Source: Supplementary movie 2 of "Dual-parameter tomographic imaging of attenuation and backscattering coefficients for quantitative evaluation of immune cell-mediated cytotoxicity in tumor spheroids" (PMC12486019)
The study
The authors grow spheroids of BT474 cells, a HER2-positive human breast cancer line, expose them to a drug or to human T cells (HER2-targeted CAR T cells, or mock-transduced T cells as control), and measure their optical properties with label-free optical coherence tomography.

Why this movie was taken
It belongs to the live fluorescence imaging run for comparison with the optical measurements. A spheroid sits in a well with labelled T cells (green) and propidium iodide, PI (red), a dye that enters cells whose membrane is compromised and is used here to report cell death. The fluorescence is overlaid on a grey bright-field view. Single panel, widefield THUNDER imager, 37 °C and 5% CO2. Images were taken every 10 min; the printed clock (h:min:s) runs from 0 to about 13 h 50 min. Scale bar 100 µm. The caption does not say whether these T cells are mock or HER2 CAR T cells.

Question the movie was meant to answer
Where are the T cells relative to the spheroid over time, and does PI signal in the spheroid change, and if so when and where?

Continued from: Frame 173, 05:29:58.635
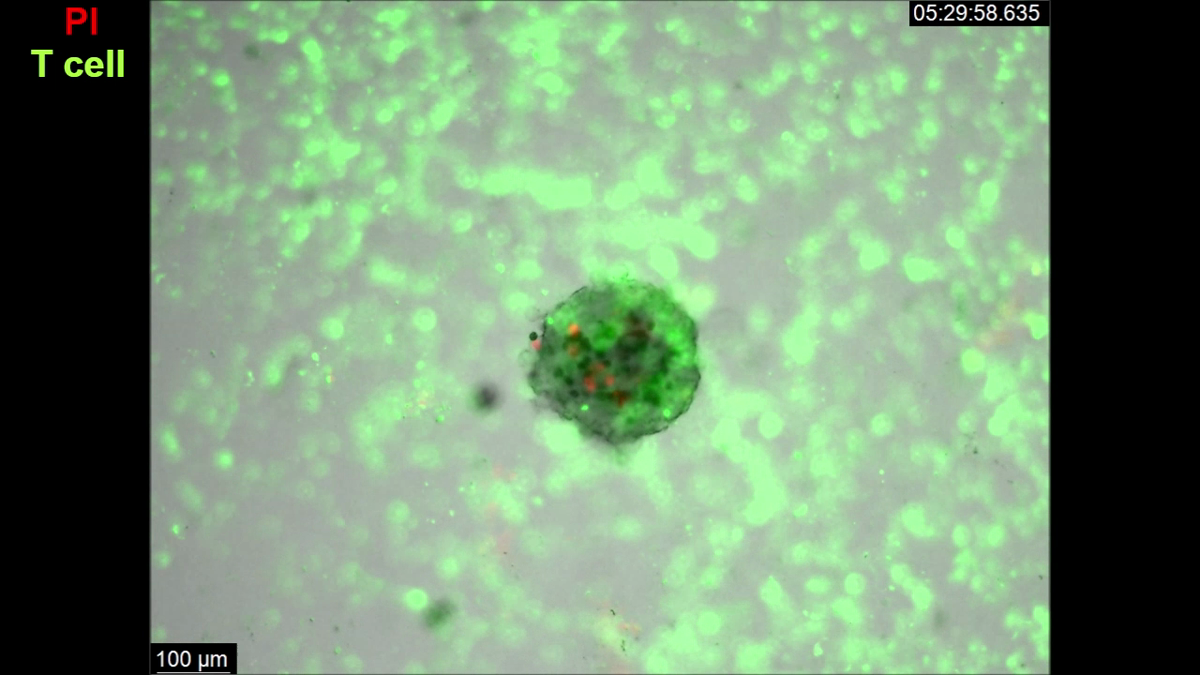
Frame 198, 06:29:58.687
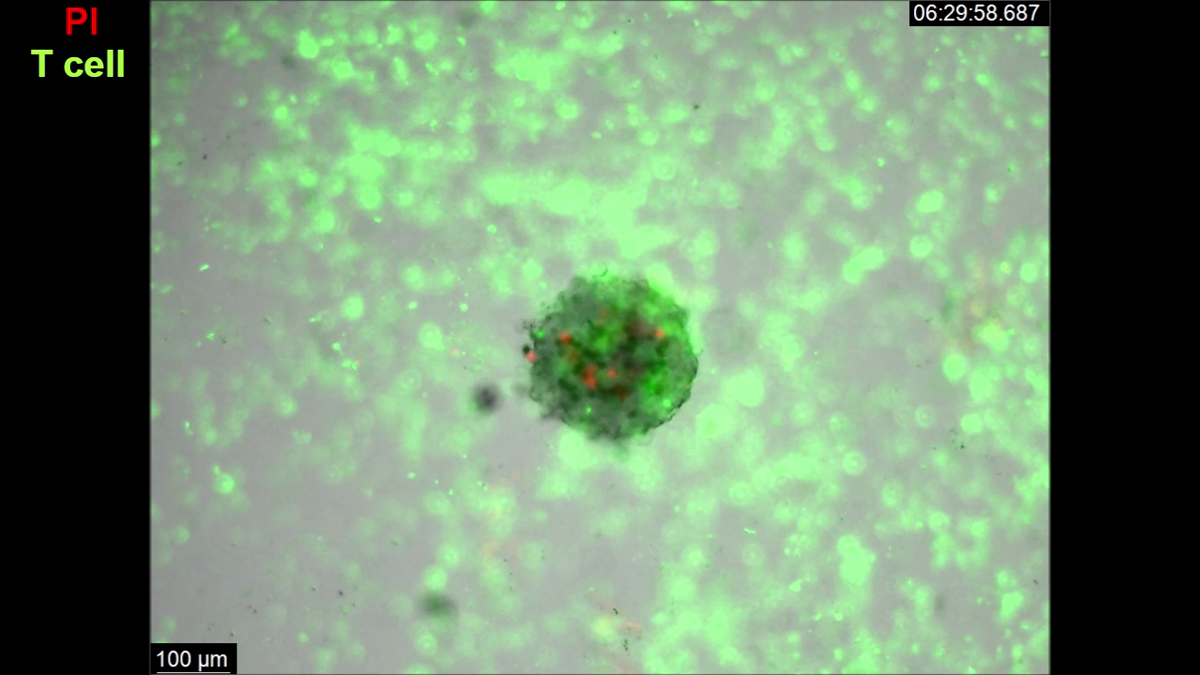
Loosening of the spheroid's surface is spreading beyond the left edge. By 6 h 20 to 6 h 30 min the BT474 cells give most of the rim a bumpy, granular outline where it had been smoother along the top and right. Cells there are probably rounding up, blebbing or losing cadherin-based adhesion. The change is abrupt after 6 h 10 min and coincides with the ball turning by nearly 10°, so a newly exposed face or a small focus change may exaggerate it. The tumour ball stays similar in size, so it is not breaking up, and the study's untreated spheroid also has a knobbly rim by this time, so loosening does not need T cells.

Membrane failure becomes distinct in the right half: a sharp PI-positive focus emerges just inside the upper right rim at about 6 h 10 min and persists, where only diffuse core signal had shown before. It lies beside dense T-cell label, which could mean local damage, but a dying T cell or turning remains possible. PI over the interior as a whole rises by about half in this hour.

T cells thin over the upper left of the spheroid but stay concentrated along its right and lower right. Outside, separate groups above the rim merge into one mass, and another aggregate condenses to the upper left, away from the tumour.

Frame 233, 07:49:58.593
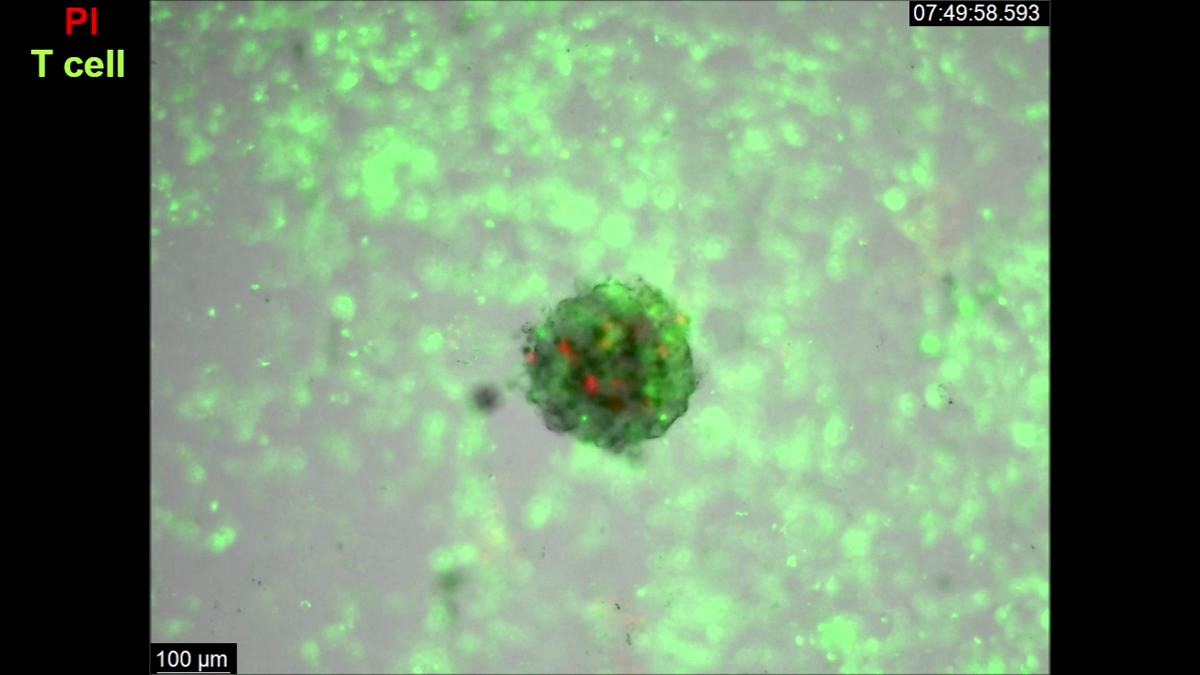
Membrane failure is spreading into the T-cell-rich upper and right parts of the spheroid. PI foci appear in the upper centre from about 6 h 50 min and at the upper right rim by about 7 h 30 min, and by 7 h 50 min weaker ones lie in the lower right. Several coincide with T-cell label, so they may be BT474 cells dying beneath attached T cells, or T cells that are themselves dying. Overlap in depth cannot separate these, so the signal is not purely a count of tumour-cell death. The older lower-left focus also brightens, probably as PI fills an already permeable cell.

T-cell label thins over the spheroid's lower right, through departure, label loss or slight turning; the tumour ball also shifts by about 10 µm. Delivery has nearly run out, with free T cells around it now converging at only about 2 µm per 10 minutes. The spheroid's rim stays lobed and a small dark bulge protrudes below, suggesting loosened cells, yet the BT474 mass keeps its size. Outside, the T-cell band above the rim breaks into separate clumps, while the upper-left aggregate compacts into a curved mass.

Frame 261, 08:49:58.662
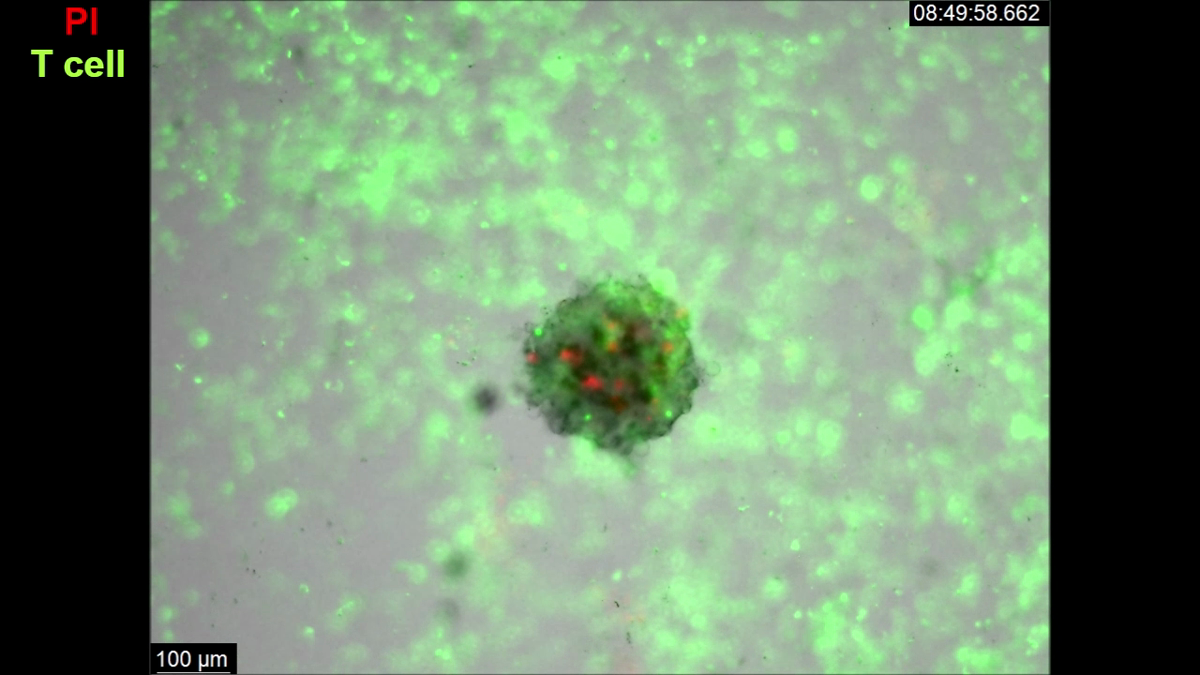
Cells at the spheroid's surface are coming apart further, while membrane failure mostly deepens where it already was. From about 8 h 10 min a clear, rounded, bubble-like protrusion stands out from the right rim, and by 8 h 50 min the lower and right edges are more knobbly. BT474 cells there are probably blebbing or rounding up as adhesion fails, as on the left earlier; the protrusion's lack of PI suggests a membrane still intact or a bleb without nucleic acid. The tumour ball stays close to its earlier size.

The PI foci mostly persist, and PI over the interior climbs steadily by roughly a sixth. Those in the upper centre and right look more purely PI-positive as T-cell label over them weakens, so either PI is building up in damaged cells, or T cells have moved away or lost label on dying. The upper-left focus broadens, modestly.

T cells still hold the upper right rim, and a compact one sits at the upper left. Outside, the curved upper-left aggregate loosens and spreads, so T-cell clustering is reversible.

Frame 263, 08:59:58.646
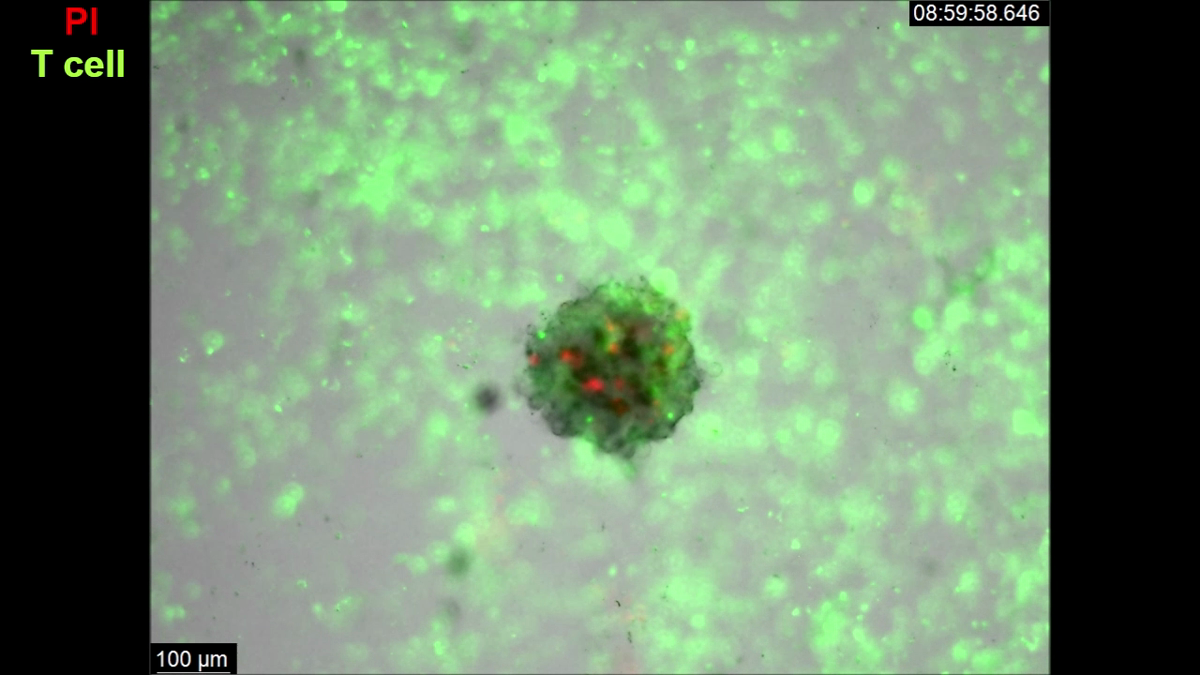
The spheroid changes little over these ten minutes: no new cells clearly lose membrane integrity and the BT474 mass stays cohesive. The same PI foci persist in the same arrangement, including the PI-positive body on the left rim. They shift by only a few micrometres together with the tumour ball, so they belong to cells held in or on it. PI over the interior still edges up by a few percent, in line with the preceding hours, so death is advancing slowly and continuously rather than having paused, partly by filling of cells already permeable.

The clear bubble on the right rim also persists without PI. Blebs of living cells usually retract within minutes, so this one is more likely a stalled bleb on an injured cell or a detached vesicle.

T cells keep their hold on the upper right rim, and the clumps above it stay in place. Free T cells are now nearly stationary, typically shifting about 4 µm, with only about one in eight moving more than 10 µm. The inward drift that delivered T cells earlier has almost stopped, and few of them show movement that would suggest active crawling.

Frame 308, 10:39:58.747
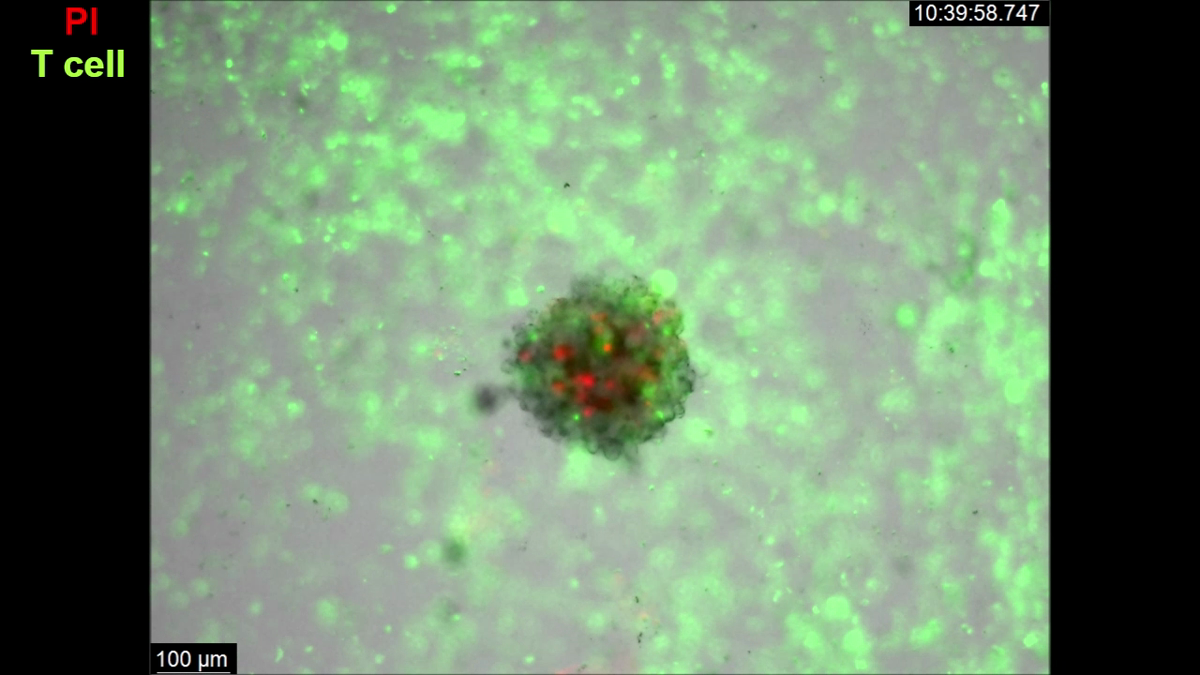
Cells on the spheroid's left side are losing their hold on each other, and membrane failure is accelerating. The tumour ball and its PI foci shift left by about 12 µm, but the left rim moves about half as far again, clearest from about 10 h. Rounded BT474 cells now stand beyond the PI-positive body that had marked that edge. They probably bulge outward as adhesion and cortical tension fail, or swell. Slight turning could contribute, but the outline has also grown by a few percent, a first sign of a loosening, slightly swelling mass rather than only a roughened surface.

PI climbs throughout these 100 minutes, with its sharpest rise at about 10 h 10 min, when new foci gather around the brightest lower-left focus and form a cluster by 10 h 30 to 10 h 40 min. They lie largely outside bright T-cell label, so they are probably dying BT474 cells. Earlier T-cell contact could have injured them, but the study's untreated spheroid gains many PI foci by the same time, so death from culture or imaging conditions is at least as likely.

T cells still occupy the upper part of the spheroid, with a rounded one at its upper right rim, while the masses above it thin and rearrange.

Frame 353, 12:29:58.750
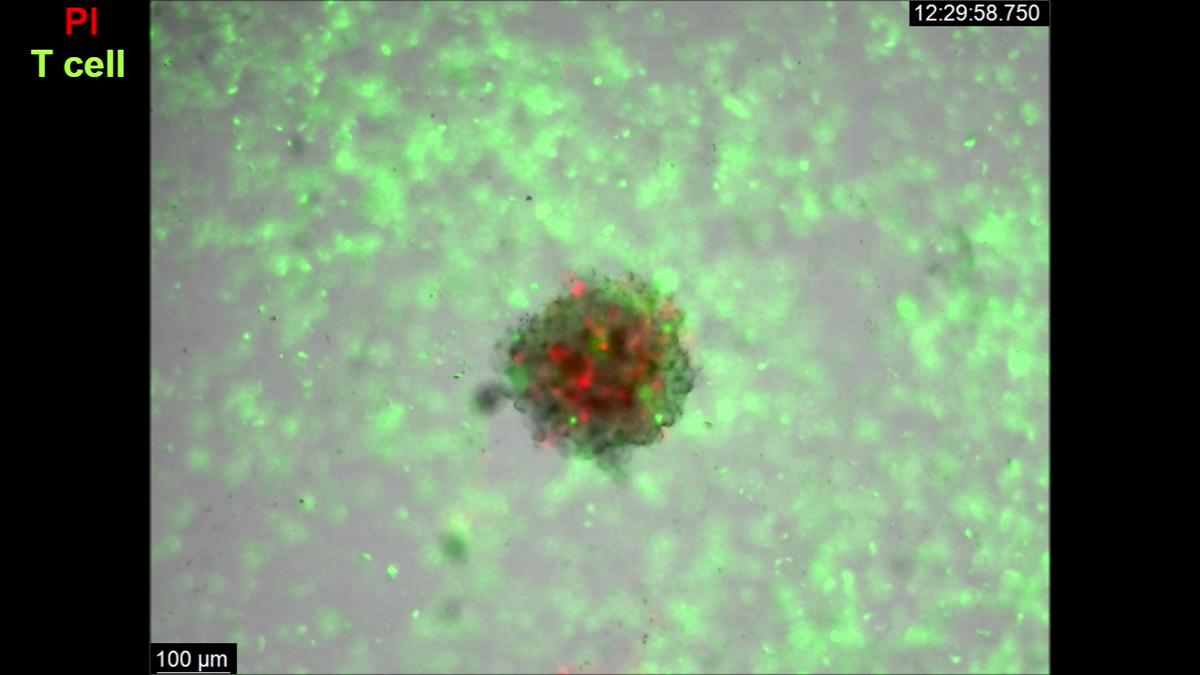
Membrane failure is now spreading to the spheroid's margin as well as through its interior, the widest PI rise so far. Between about 11 h 20 and 11 h 40 min, PI-positive bodies appear on the lower left, lower right and upper left rim, and a bright one joins the upper left by 12 h 30 min. More PI foci also fill the centre and right half. The rim bodies are probably BT474 cells losing their neighbours as they die, though dead T cells stuck to the surface would look similar. The broader PI could include delayed membrane failure in cells injured hours ago, but T cells need not be the cause: they lack a HER2 receptor, and PI in the study's untreated spheroid broadens in these hours too.

T-cell label over the tumour ball keeps falling overall, by departure, death, bleaching or dilution, while a patch on the left side stands out from about 11 h 20 min and the upper right rim keeps its T cells; entry remains unresolved.

The spheroid enlarges slightly, its outline by about 3%, but does not break up: many BT474 cells lose membrane integrity while the mass still coheres.

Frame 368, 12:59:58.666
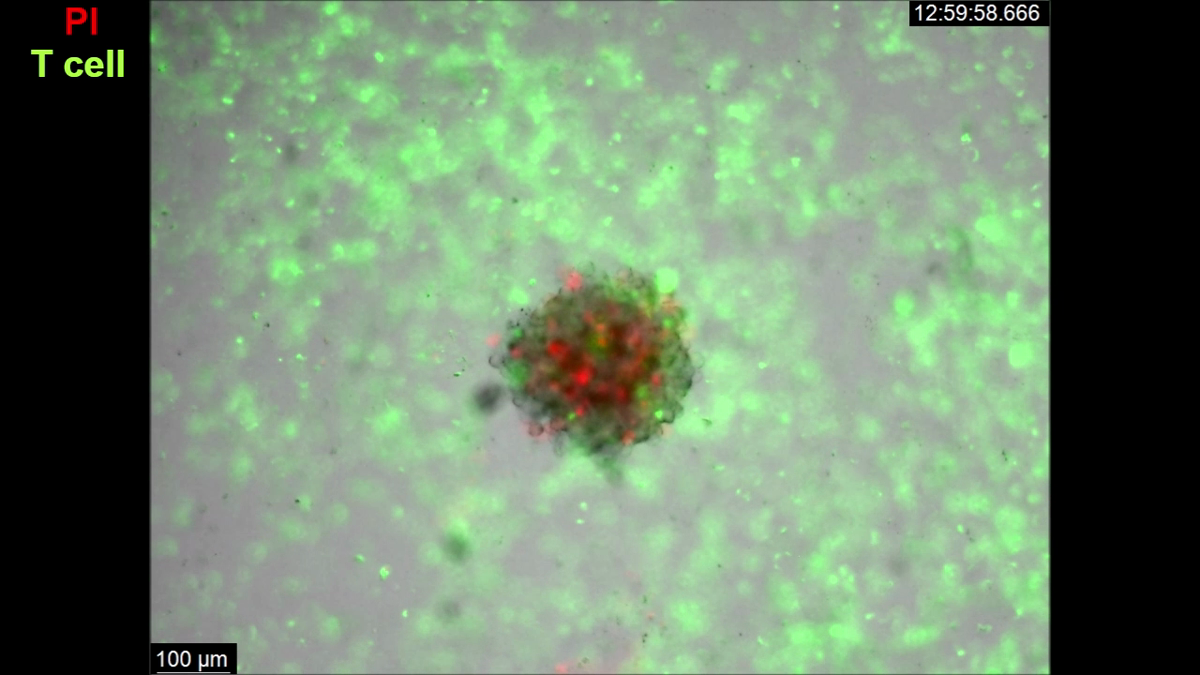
Cells at the spheroid's margin are now dying and coming loose while membrane failure inside continues. On the lower left rim, rounded bodies stand out more separately by 12 h 50 min, with PI in or beside them, and a PI focus becomes distinct on the lower right rim. By 13 h a faint PI-positive body lies just beyond the left rim, above a clear, PI-negative bubble. These are probably BT474 cells rounding up, blebbing and losing their neighbours, with membrane failure at different stages; a dead T cell drifting in could explain the outer body, which has only just appeared.

The interior PI foci largely persist in place, but PI between them goes on rising at about the pace of the previous two hours, so death is not slowing there. The bright PI body on the upper left rim shifts slightly outward but stays attached.

T cells keep the left patch and the upper right rim, with no clear new recruitment. The BT474 mass still coheres at similar size, shedding at its edge at most.

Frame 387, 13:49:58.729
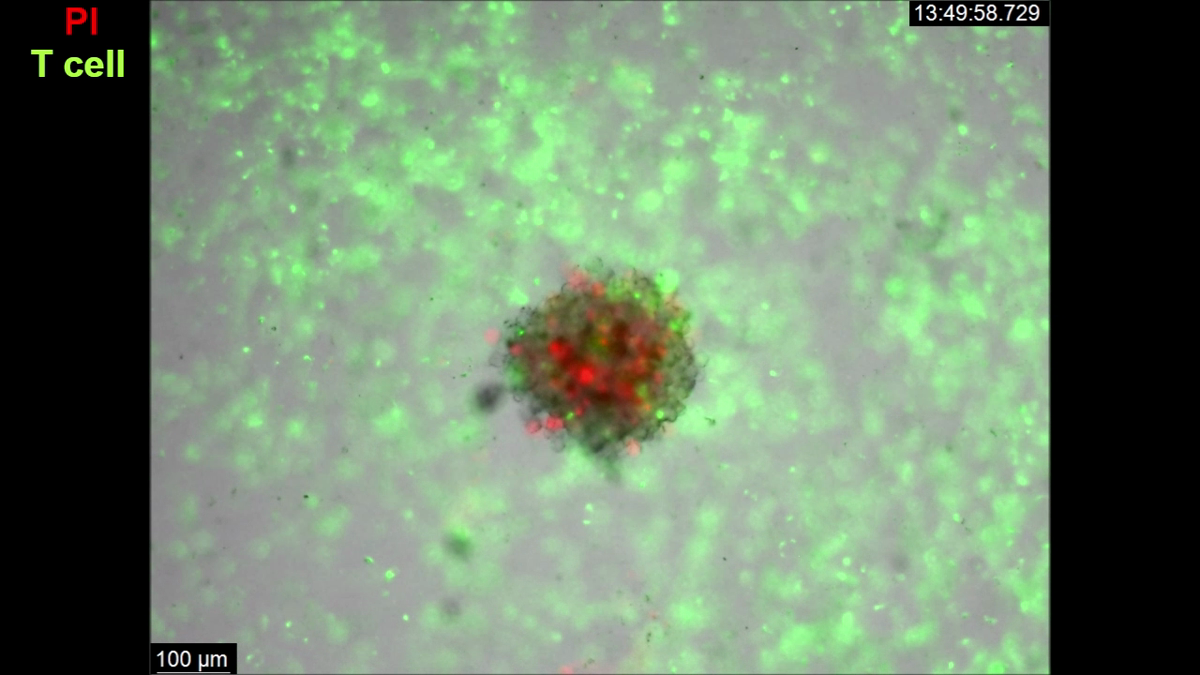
Membrane failure is still advancing at the spheroid's margin and through its interior. On the lower left rim, weak PI becomes two bright, separate bodies by about 13 h 40 min, so cells that were rounding up there, probably BT474, have become more permeable. The lower right PI focus now sits at the very edge, as if that cell is losing its neighbours. Inside, PI rises by roughly another tenth in 50 minutes and covers most of the core. The faint PI-positive body beyond the left rim stays put for 50 minutes, so it is probably tethered debris or a shed cell rather than a passing T cell. The upper left rim PI spreads and breaks up, through fragmentation, loss of nucleic acid or a focus shift.

The left T-cell patch and the compact T cell at the upper right persist, while aggregates outside rearrange without new recruitment. Over the movie, T cells gather first and PI rises hours later, but the BT474 mass never breaks up. That order does not show killing by T cells: these are mock T cells, and the study's untreated spheroid also becomes widely PI-positive over the same hours.

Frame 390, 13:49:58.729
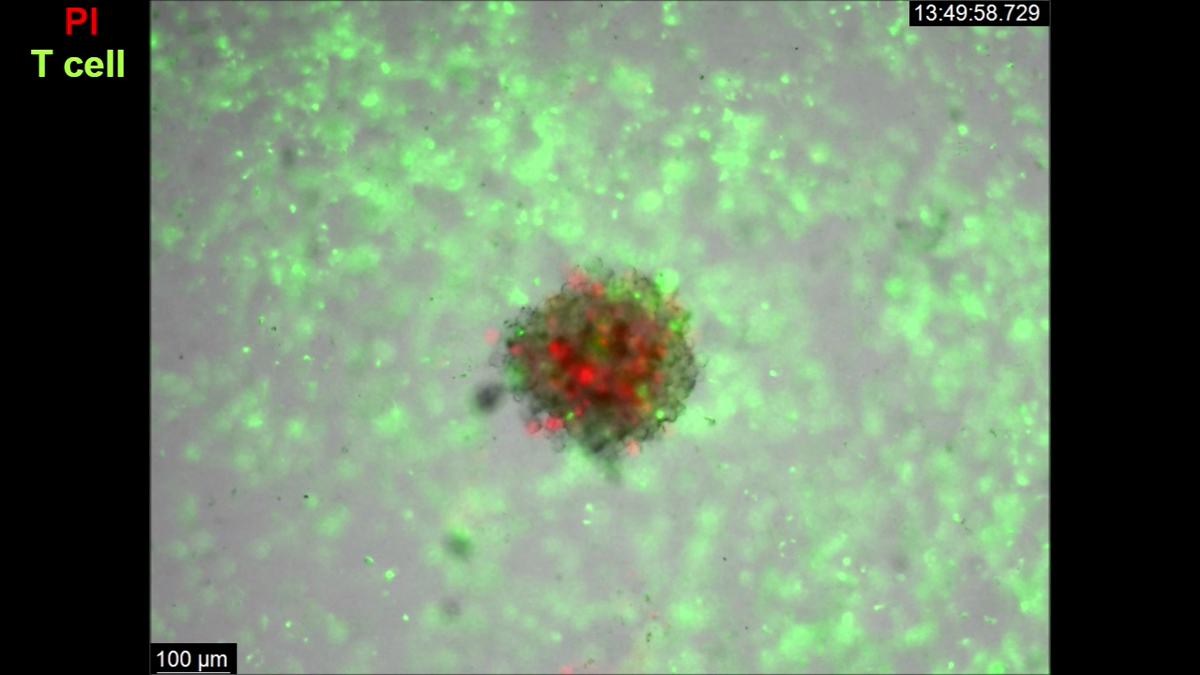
No biological time passes here: the clock stays at 13 h 49 min 58 s and every T cell, PI focus and rim protrusion stays where it was, so the movie is holding its last time point. This stillness says nothing about whether T cells have stopped moving or BT474 cells have stopped dying.

The system is therefore left as last described, with a cohesive BT474 mass carrying many PI-positive cells in its interior and several at its rim, and T-cell label still on its upper right edge. PI was still rising at the lower left margin just before recording ended, so membrane failure had probably not finished. Whether the spheroid would later have broken up, or whether T cells entered it, remains unanswered.

